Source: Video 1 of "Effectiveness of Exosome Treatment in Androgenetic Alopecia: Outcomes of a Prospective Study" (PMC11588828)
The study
The authors isolate exosomes from culture medium of human foreskin-derived mesenchymal stromal cells, using a polyethylene glycol/dextran two-phase system. They characterise the preparation, inject it into the scalp of men with androgenetic alopecia, and follow hair density and patient satisfaction.

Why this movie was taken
It is part of the characterisation of the preparation, not of the scalp treatment. A diluted exosome sample in the flow cell of a NanoSight NS300 nanoparticle tracking instrument (488 nm laser, camera level 16) is filmed. No cells are in view. Single greyscale panel: bright spots on a dark background are particles in suspension, seen by the light they send to the camera; no fluorescent label is mentioned. The instrument software follows individual particles to estimate size and concentration. The methods mention 30 s in connection with the captures, but this clip's frame interval and real duration are not stated. No clock or scale bar is shown, so spot size should not be read as particle size.

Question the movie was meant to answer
What do the particles in the isolated preparation look like in suspension, and how do they behave over time?

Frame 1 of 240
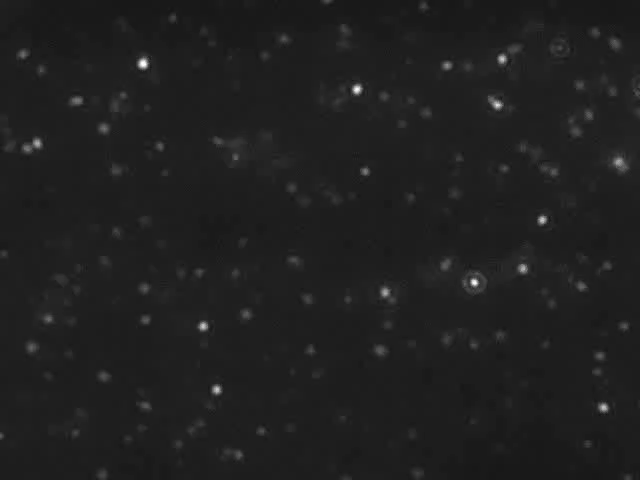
The particles here are a cell-free preparation from foreskin mesenchymal stromal cells, probably including many exosomes. From other work, exosomes form as small vesicles inside endosomes and leave the cell when those endosomes fuse with the plasma membrane, carrying proteins and RNA within a lipid bilayer. Outside the cell they have no motor: solvent molecules jostle them, and smaller particles diffuse faster. The instrument uses that relation to turn each particle's wandering into a hydrodynamic diameter, so the movie probes how the particles move and whether they stay separate.

At this moment the preparation is a dilute, mostly dispersed suspension, with roughly a hundred or more particles spread through the field and no large clump. The population scatters light unevenly: a few particles are intense and most are faint. Scattering rises steeply with size, so the bright minority may be larger vesicles or small aggregates, although composition and depth also matter; the rings around some mark focus or diffraction, not membrane. A few particles sit nearly touching, which could be true association or chance overlap at different depths. Without a label, scatter cannot separate exosomes from protein aggregates, lipoproteins or residual polymer. One frame cannot yet show motion.

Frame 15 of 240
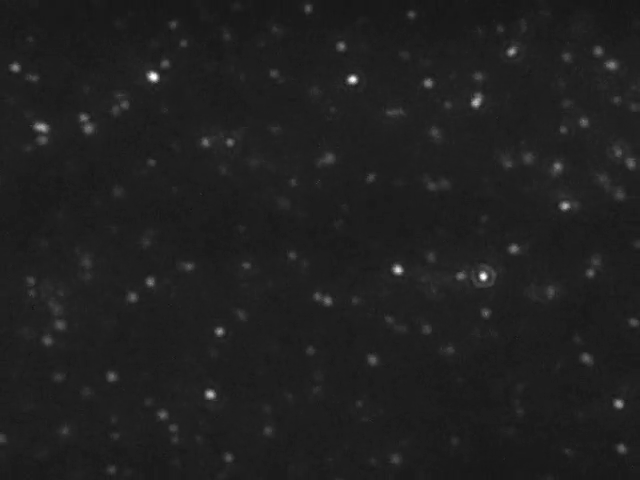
The particles are wandering by Brownian motion, as expected of passive objects buffeted by water molecules. The brightest can be followed individually: they end up displaced in different directions, and one near the upper left steps back before moving the other way. Neighbours do not share a heading, so any bulk flow over this interval is weak compared with diffusion.

Motion also runs in depth. A faint ringed particle at the upper right fades away, probably leaving the focal plane, while a hazy patch left of centre gives way to two distinct particles. Such brightness changes need not mean that vesicles form or break.

The contacts are partly transient: a bright spot at the far right resolves into fainter neighbours, favouring overlap or loose proximity there. One bright pair at the upper right stays close, but its gap and orientation change, so weak association remains possible and a rigid dimer is less likely. No growing clump appears, and the suspension stays mostly dispersed.

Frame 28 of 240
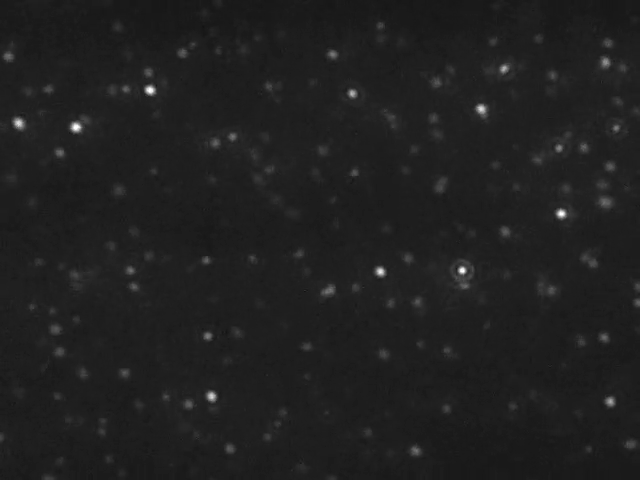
The particles keep diffusing, and close encounters sort into ones that end and ones that last longer. At the left edge, a bright particle and its fainter neighbour steadily part, so they were not bound. Just to their right, two moderately bright particles repeatedly overlap and separate, and now appear mainly as one more intense spot. Overlapping scatter or a focus change explains this without fusion.

The bright pair at the upper right is harder to settle. It has merged into one spot, reopened side by side, and nearly merged again, which fits either a loose association or two particles lingering nearby. The ringed particle's faint neighbour approaches and now lies beneath it, an encounter but not yet aggregation.

Displacements still vary: the ringed particle and its bright left-hand neighbour both shift left, while the bright one near the bottom wanders left and comes back almost to where it began. Several bright particles end to the left or lower, so a weak shared drift remains possible beneath the random steps. The upper-middle particle dims and gains a faint ring, probably by changing depth.

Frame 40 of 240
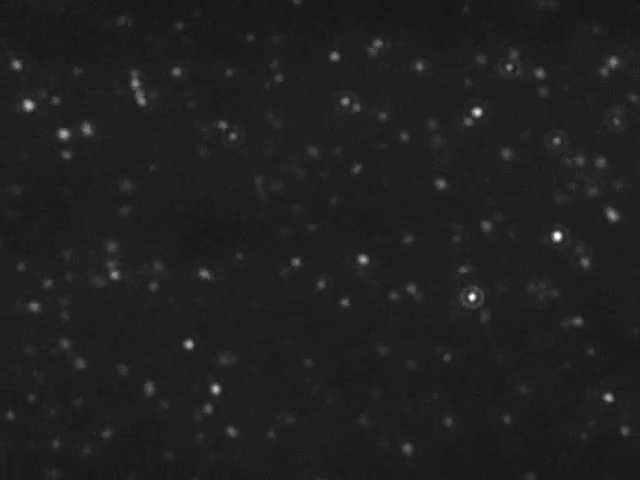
Diffusion now undoes two of the contacts left open earlier. The ringed particle and its faint neighbour overlap, then the ringed one moves downward and a faint particle, probably the same neighbour, reappears above it. They apparently passed at close range or at different depths without sticking. At the left, the single intense spot resolves into two particles, confirming overlap rather than fusion.

One contact persists: a bright particle at the upper right keeps a dimmer partner close by while the partner swings from below it to its lower left. That fits weak association, though prolonged proximity is still possible. At the upper left, the brightest particle and its neighbours now form a short chain; this has only just appeared, so chance alignment or motion during exposure is as plausible as aggregation.

The bright right-hand particle also moves downward, but the central one moves up and left and one near the left edge moves up and right. With headings this scattered, random steps dominate; a slow shared drift could still be hidden beneath them.

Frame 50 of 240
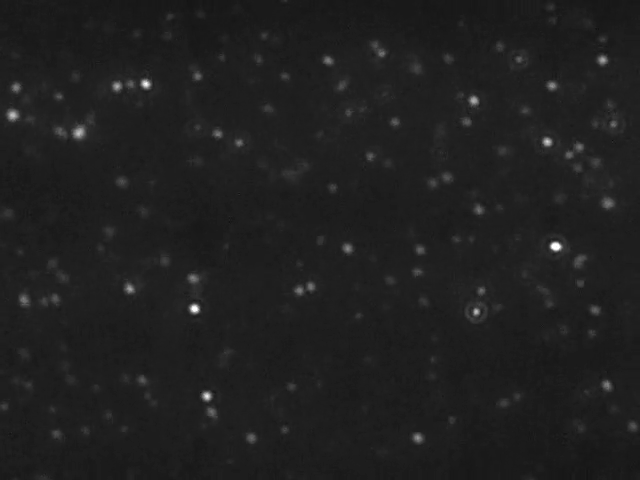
Brownian motion keeps breaking contacts and making new ones, with no sign of progressive aggregation. The upper-left chain falls apart: its members first regroup into a close pair, which then widens steadily into separate particles, so chance alignment explains it better than aggregation. The upper-right bright particle and its dimmer partner, which I thought might be weakly associated, swing around each other and end with a clearly wider gap, which argues against a stable bond.

On the left, two bright particles approach, overlap, reopen and overlap again, now reading as one intense spot. Near the bottom, another pair merges and separates. Both look like diffusing neighbours whose scatter sums temporarily; fusion is not needed.

Left of centre, one bright particle climbs steadily, while the ringed and bright right-hand particles move downward. Random steps can give such a run by chance, and the opposing headings show that any shared flow is weak beside diffusion.

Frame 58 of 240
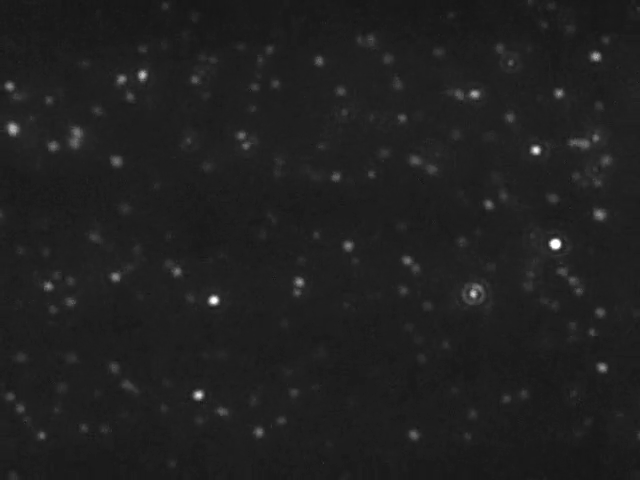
The particles' wandering now shows the reversals that distinguish diffusion from steady flow. The ringed particle, which had been moving downward, climbs instead, while the bright right-hand particle goes out to the right and comes back almost to its start. The faint neighbour above the ringed particle slips inside its rings, which look fuller and uneven there; overlapping scatter explains this without binding, and the encounter is still in progress.

Encounters again end differently. The bottom pair drifts well apart, and the bright left-of-centre particle and the dimmer one above it go opposite ways. The intense spot at the left reopens into two particles, excluding fusion there, but they then stay close and turn from diagonal to upright. A central pair likewise overlaps, reopens and rotates about a quarter turn without parting. Loose association would let pairs tumble like this, but two slow diffusers lingering nearby would look similar.

At the upper right, a dimmer particle, perhaps the earlier partner, is again close to the bright one, so repeated encounter remains plausible there. The suspension remains dispersed.

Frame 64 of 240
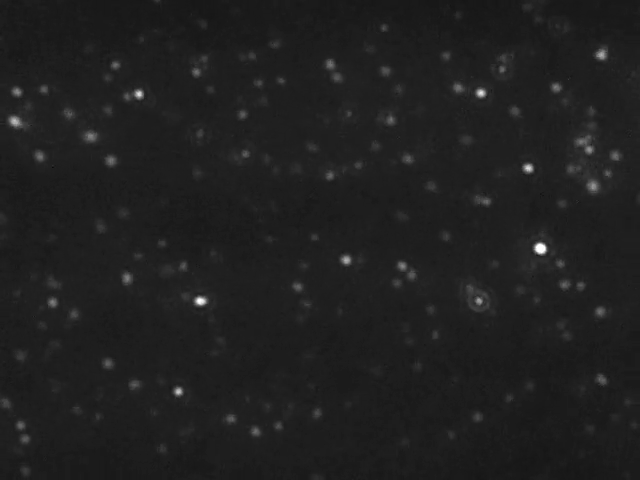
The preparation now shows its densest local gathering so far, but still as separate particles. At the far right, faint particles crowd together as a brighter one climbs from below to their lower edge. Several centres stay resolved and keep rearranging, so this looks more like particles overlapping in projection at different depths than a compact aggregate. A loose association remains possible.

Elsewhere, three possible pairs come apart. The bright upper-right particle and its dimmer neighbour separate further, and a close pair left of centre opens up. The left-hand pair, which had stayed close while turning upright, also parts: its fainter member moves up and away as the brighter one shifts right. All three favour lingering proximity over binding.

Three of the brightest particles, at the right, left and bottom, all move left, the bottom one steadily. Weak drift could contribute to these runs, but the ringed and bright upper-right particles move right, so uniform flow alone does not explain the motion.

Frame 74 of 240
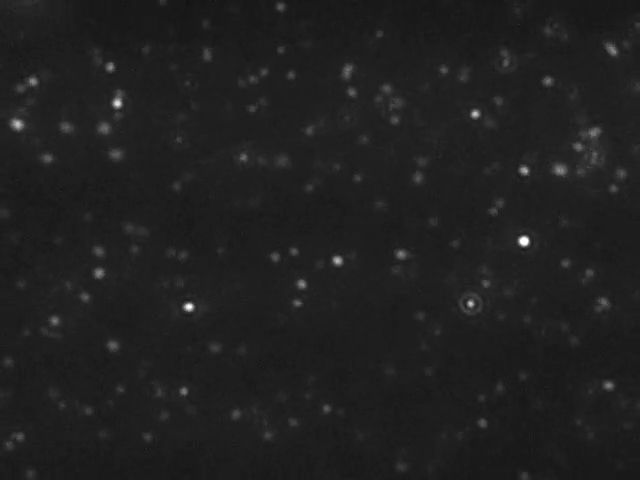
The local gathering at the far right loosens at one edge but does not disperse. The brighter particle that had climbed to its lower side moves off to the left, so it was not bound there. The fainter members stay crowded and draw into a smaller, speckled patch, with one bright particle at its top. The patch's shifting internal pattern could come from defocused, overlapping scatter or from a loose aggregate, and this view cannot separate the two.

Elsewhere, particles keep meeting and reshuffling. A close pair above the brightest right-hand particle overlaps, then reopens upright and tilts the other way; as in earlier pairs, this fits tumbling together or repeated close passes. The ringed particle loses the hazy neighbour at its upper left.

Random steps still dominate over any shared drift: the bottom bright particle reverses to the right, and the right-hand one's leftward run slows, while the upper-right bright particle descends.

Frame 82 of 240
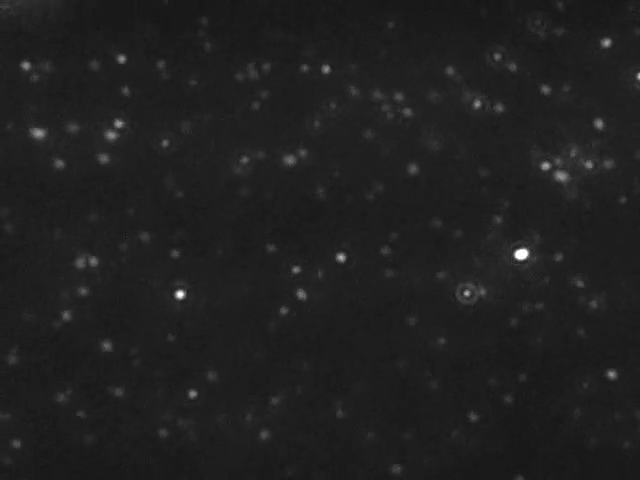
The crowded patch at the far right now opens out, which weakens the case for a compact aggregate. The particle at its top separates first; the speckled remainder briefly tightens, then spreads until several members stand apart. Overlapping, defocused vesicles or other particles explain this more simply, though loose contacts could have come undone. On its left side, a brighter neighbour wanders right and closes on the particle that had just left the patch, which itself barely shifts; the two remain resolved, as expected of random encounters.

At the upper left, the upright pair parts as its brighter member descends beside another particle. The ringed particle acquires a faint companion that stays close while moving from its upper right to its right side, another possible but unproven association.

The brightest right-hand particle becomes more intense and sometimes elongated. A depth change, motion during exposure or an overlapping neighbour could cause this, so it does not show vesicle growth. Another bright particle enters at the upper right edge, showing that the tracked population exchanges with surrounding fluid.

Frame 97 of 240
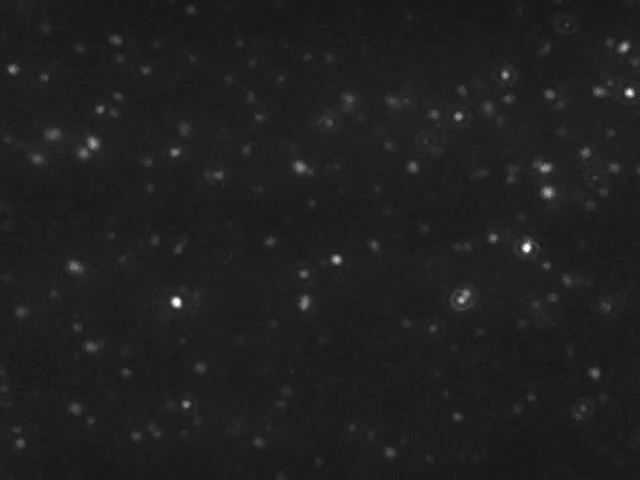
Diffusion has now largely dispersed the far-right gathering, so a compact aggregate is unlikely there. Its faint members spread apart, and its two brightest particles, nearly touching before, separate into an upright pair with a clear gap. The two may still be lingering neighbours, but they are not rigidly joined.

The ringed particle and its companion make the best current case for association. The companion swings from the right side to above, overlaps it, and now shows as a second spot within the rings while the pair shifts. Because overlapping scatter can hide a depth difference, a long encounter remains possible.

The brightest right-hand particle loses its extra intensity and its rings widen while it barely moves sideways. This reversal supports a depth change rather than vesicle growth.

At the upper left, partners are exchanged: one member of the close pair moves up and well away, while a third particle closes on the one left behind, overlaps it briefly and stays beside it. Two particles near the left edge draw together until they overlap, and two central particles meet. Contacts come and go without a growing clump.

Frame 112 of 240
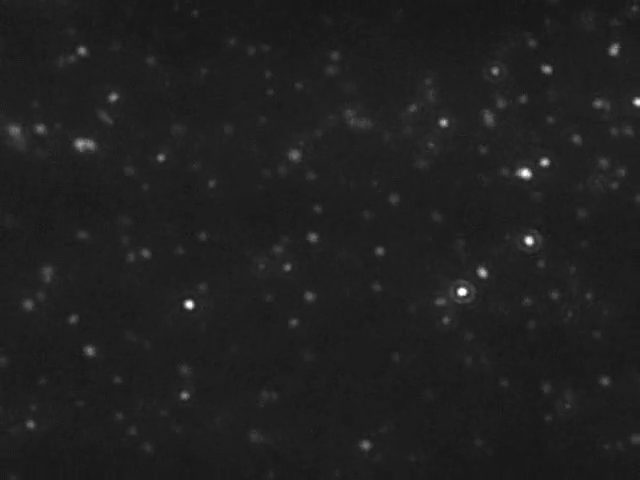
The best candidate for bound particles shifts, because the ringed particle can no longer be shown to have a partner. Its two inner spots merge, then it shows a single, increasingly intense centre. The companion may have overlapped it, changed depth or moved off; a faint neighbour seen briefly at its left could be the companion, but identity is uncertain. The gain in scatter does not demonstrate fusion. Another bright particle now approaches from the upper right.

The close upper-left pair makes a stronger case: its members turn through horizontal, diagonal and upright arrangements, then overlap again without clearly parting. A tethered pair could tumble this way, though prolonged proximity remains possible.

The right-hand upright pair behaves differently. Its gap widens, closes almost to contact, then reopens as the lower particle swings to the left, showing how diffusion can reunite unbound neighbours. The faint far-right particles likewise briefly crowd again and loosen. There is still no growing clump.

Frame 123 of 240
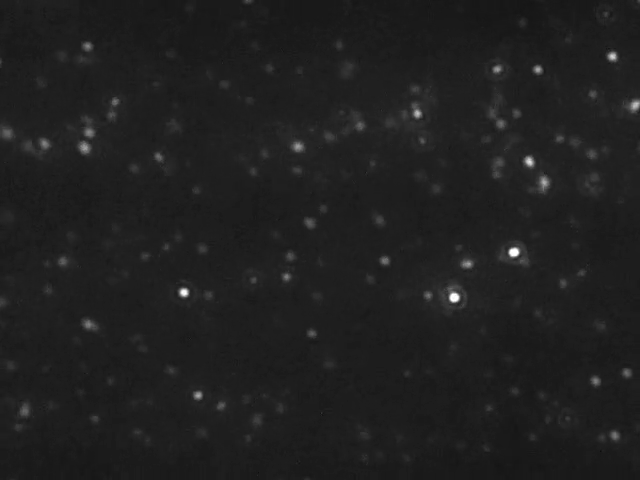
The particles keep diffusing, and their contacts again prove mostly reversible. The bright neighbour approaching the ringed particle comes closer without touching, then retreats and dims, so this was a near pass rather than capture. A faint neighbour meanwhile enters the rings from the left and is no longer resolved, while a faint particle reaches the lower right of the brightest right-hand particle. Overlap explains both without binding.

The close upper-left pair turns upright, overlaps, then reopens upright with a clearer gap. Continued turning still permits a loose tether, but the widening weakens the case for a fixed dimer. The right-hand pair also widens before its lower member, now dimmer and irregular, swings to the right.

Several bright particles end up to the left, allowing weak drift, but that lower member and one near the bottom go right. A diffuse glow brightens at the upper-left edge and fades without travelling, as it has at intervals before; an out-of-focus source or stray light is more likely than a passing particle. No growing clump is visible.

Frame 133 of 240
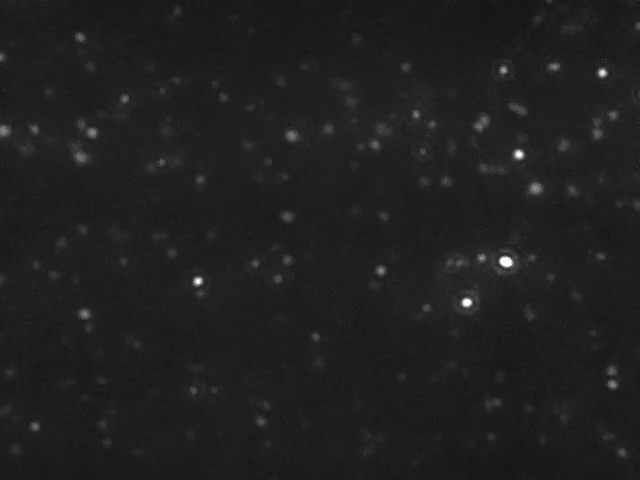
Random thermal motion releases several close partners and creates a new encounter, so the preparation still shows no lasting aggregation. A faint particle emerges from the upper left of the ringed particle and moves away above it, probably the neighbour that was hidden there, which favours overlap over binding. The close upper-left pair now separates clearly, further weakening the tether idea.

At the lower right, two particles approach from a wide gap and become a near-touching upright pair. They stay resolved, so contact is not established. The bright left-hand particle also has a faint neighbour closing in and swinging beneath it.

The brightest right-hand particle brightens and elongates without its resolved faint neighbour joining it; depth change, with motion during exposure, is likelier than growth. The bottom particle instead dims and gains a ring, probably leaving focus. The ringed and left particles move right while the brightest moves left, so shared drift cannot explain the motion.

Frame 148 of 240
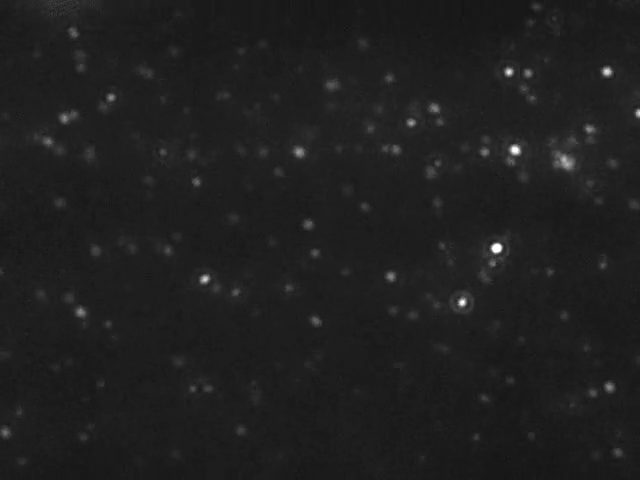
Diffusion has brought together a second local gathering on the upper right, so crowding recurs even though the earlier far-right patch dispersed. A moderately bright particle moves up and right toward several faint ones; they stay separate at first, then overlap late in the interval as a brighter, speckled patch. Several centres remain visible, so projected overlap or loose association is likelier than fusion, and its persistence will be the test.

The brightest right-hand particle alternates between elongated and round as it climbs, pointing to motion during exposure or transient overlap rather than growth. Faint neighbours to its left draw in, and one or more now lie beneath it.

The lower-right pair turns from upright to nearly horizontal without parting, but its gap widens slightly. That permits a loose tether without requiring one. At the upper right, two bright particles close most of their gap late in the interval yet stay resolved. The upper-left glow returns at the same edge, so a lingering out-of-focus source or stray light fits better than a single passing particle.

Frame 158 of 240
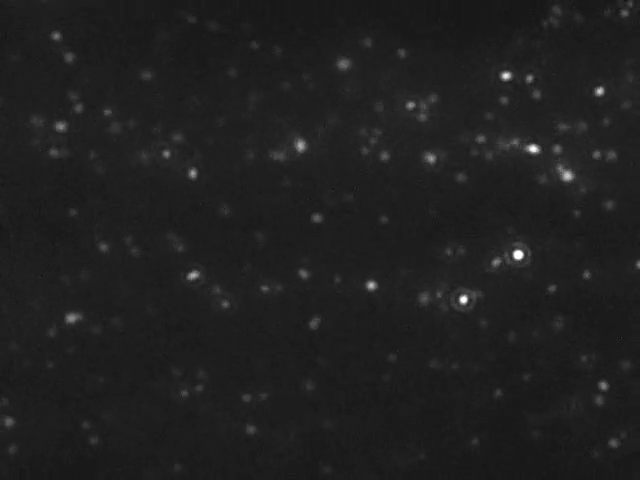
The second gathering fails its persistence test as a whole: Brownian motion pulls most members out, leaving a small core. The speckled patch stretches into a diagonal string, tightens briefly, then thins as faint particles stand apart above and to its left. The bright elongated spot that remains is probably two or more particles overlapping or loosely associated, so aggregation is not excluded there.

The brightest right-hand particle moves right and opens a clear gap from its faint neighbours, which argues against capture. Above it, another bright particle also shifts right and often looks elongated, with a row of faint particles now on its left. Overlap or motion during exposure explains that shape without growth.

The lower-right pair opens further, then closes as it swings back upright. Such a variable gap rules out a rigid dimer, though not a loose tether. The two upper-right bright particles also widen their gap. Meanwhile two bright particles farther left move left, so uniform flow does not explain the displacements.

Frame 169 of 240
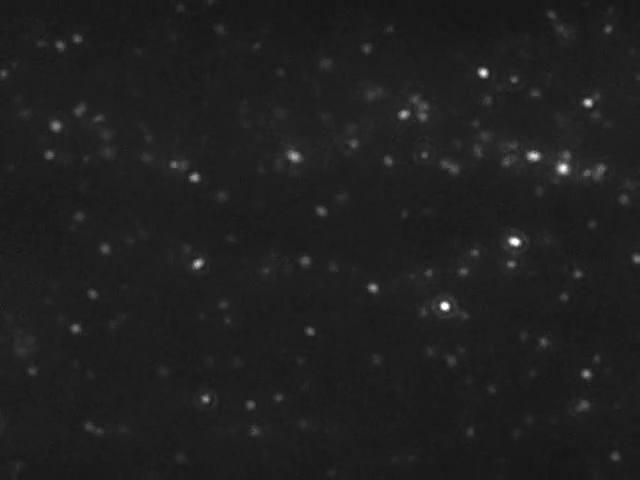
Diffusion now undoes more of the lingering pairs, favouring overlap over binding. An elongated spot at the left opens into two particles that turn upright and move well apart. The lower-right pair, which I left as possibly tethered, also parts to about twice its earlier gap, so a short tether is now unlikely.

The core of the upper-right gathering resolves too: its elongated spot becomes a compact bright particle with a dimmer one distinct above it. The gain in brightness fits a return to focus or overlapping scatter, not growth. Farther left, a hazy spot splits, and one of its members appears to join a third particle while the other stays apart, a simple exchange of neighbours.

The brightest right-hand particle meets a faint neighbour again; it closes in from the lower left and swings beneath, still resolved. Several right-side particles end up left while central ones barely shift, so weak local drift remains possible.

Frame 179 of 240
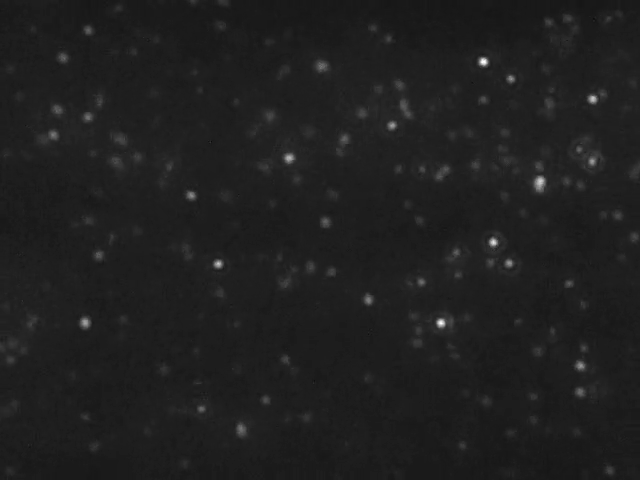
Brownian motion now brings three pairs into overlap, but each merger is too recent to count as aggregation. At the upper right, the compact particle left from the second gathering dims and moves left while its bright neighbour descends; they touch diagonally, then become one upright, elongated spot. At the left and near the bottom, two vertically stacked pairs close their gaps and now each read as one more intense spot. Summed scatter explains the brightening without vesicle fusion, and persistence will test for binding.

The brightest right-hand particle moves left and dims. Its neighbour swings from beneath to the lower right, brightens and gains a ring, yet stays resolved, so capture remains unsupported. The far-right faint patch gives way to two distinct ringed particles, probably after a depth change; it is not one compact clump.

The bright left-hand particle moves steadily right as several right-side particles move left, opposing headings that uniform drift cannot produce.

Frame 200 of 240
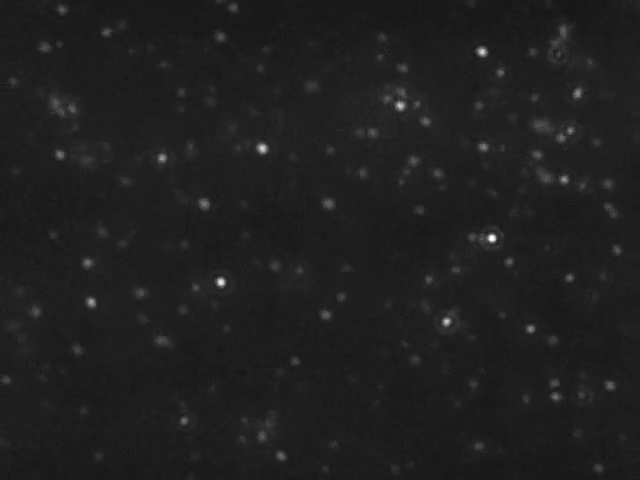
Brownian motion puts the three recent overlaps to the test, and none shows a durable bond. The bottom pair's intense spot breaks into several faint particles standing apart. At the left, a fainter particle emerges beside the bright one and moves away, probably the hidden partner. The upper-right elongated spot reopens at once into two particles, the dimmer one moving up and right to a clear gap, so neither fusion nor a rigid bond holds there. A partner, probably the same one, later closes in again within a chain of faint neighbours that ends partly as haze, a repeat encounter rather than proof of attachment.

The brightest right-hand particle and its neighbour dim to similar intensity as an upright pair, close in, then read as one intense ringed spot. Overlap and refocusing fit better than fusion. Near the top, a dimmer particle swings close beneath a bright one, then parts.

New loose gatherings form around a bright upper-middle particle and at the upper left, with several centres still resolved. The central bright particle moves left, while the one to its lower left steps left and then returns, so random steps outweigh any shared drift.

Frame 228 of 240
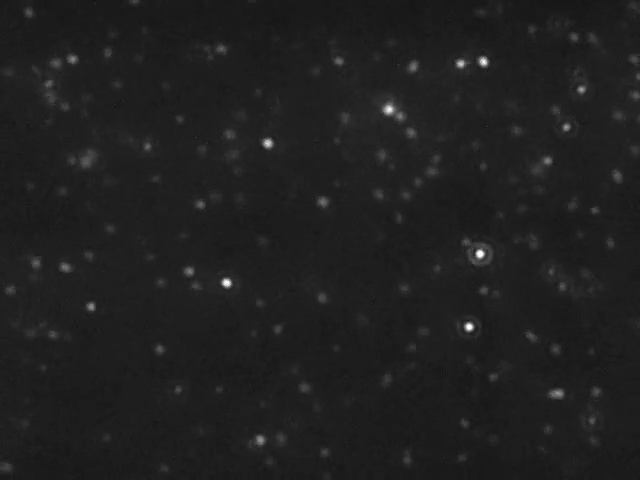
Brownian motion keeps rearranging the particles without building a clump, and the two loose gatherings from the last note behave differently. At the upper left, the members briefly read as one compact bright spot, then spread into a string of separate particles, so overlap explains that spot better than aggregation. Around the bright upper-middle particle, the neighbours above thin out, but one remains close at its lower right, so weak association is not excluded there.

The upper of the two ringed right-hand particles dims, elongates and brightens again more than once. A faint neighbour stays nearby but its gap varies, which argues against a rigid dimer; changing depth or a second particle hidden within the rings could explain the fluctuations, without growth.

At the lower right, an upright pair closes into one elongated spot that turns horizontal, too recently to show binding. The two ringed particles shift in opposite directions, again unlike uniform drift.

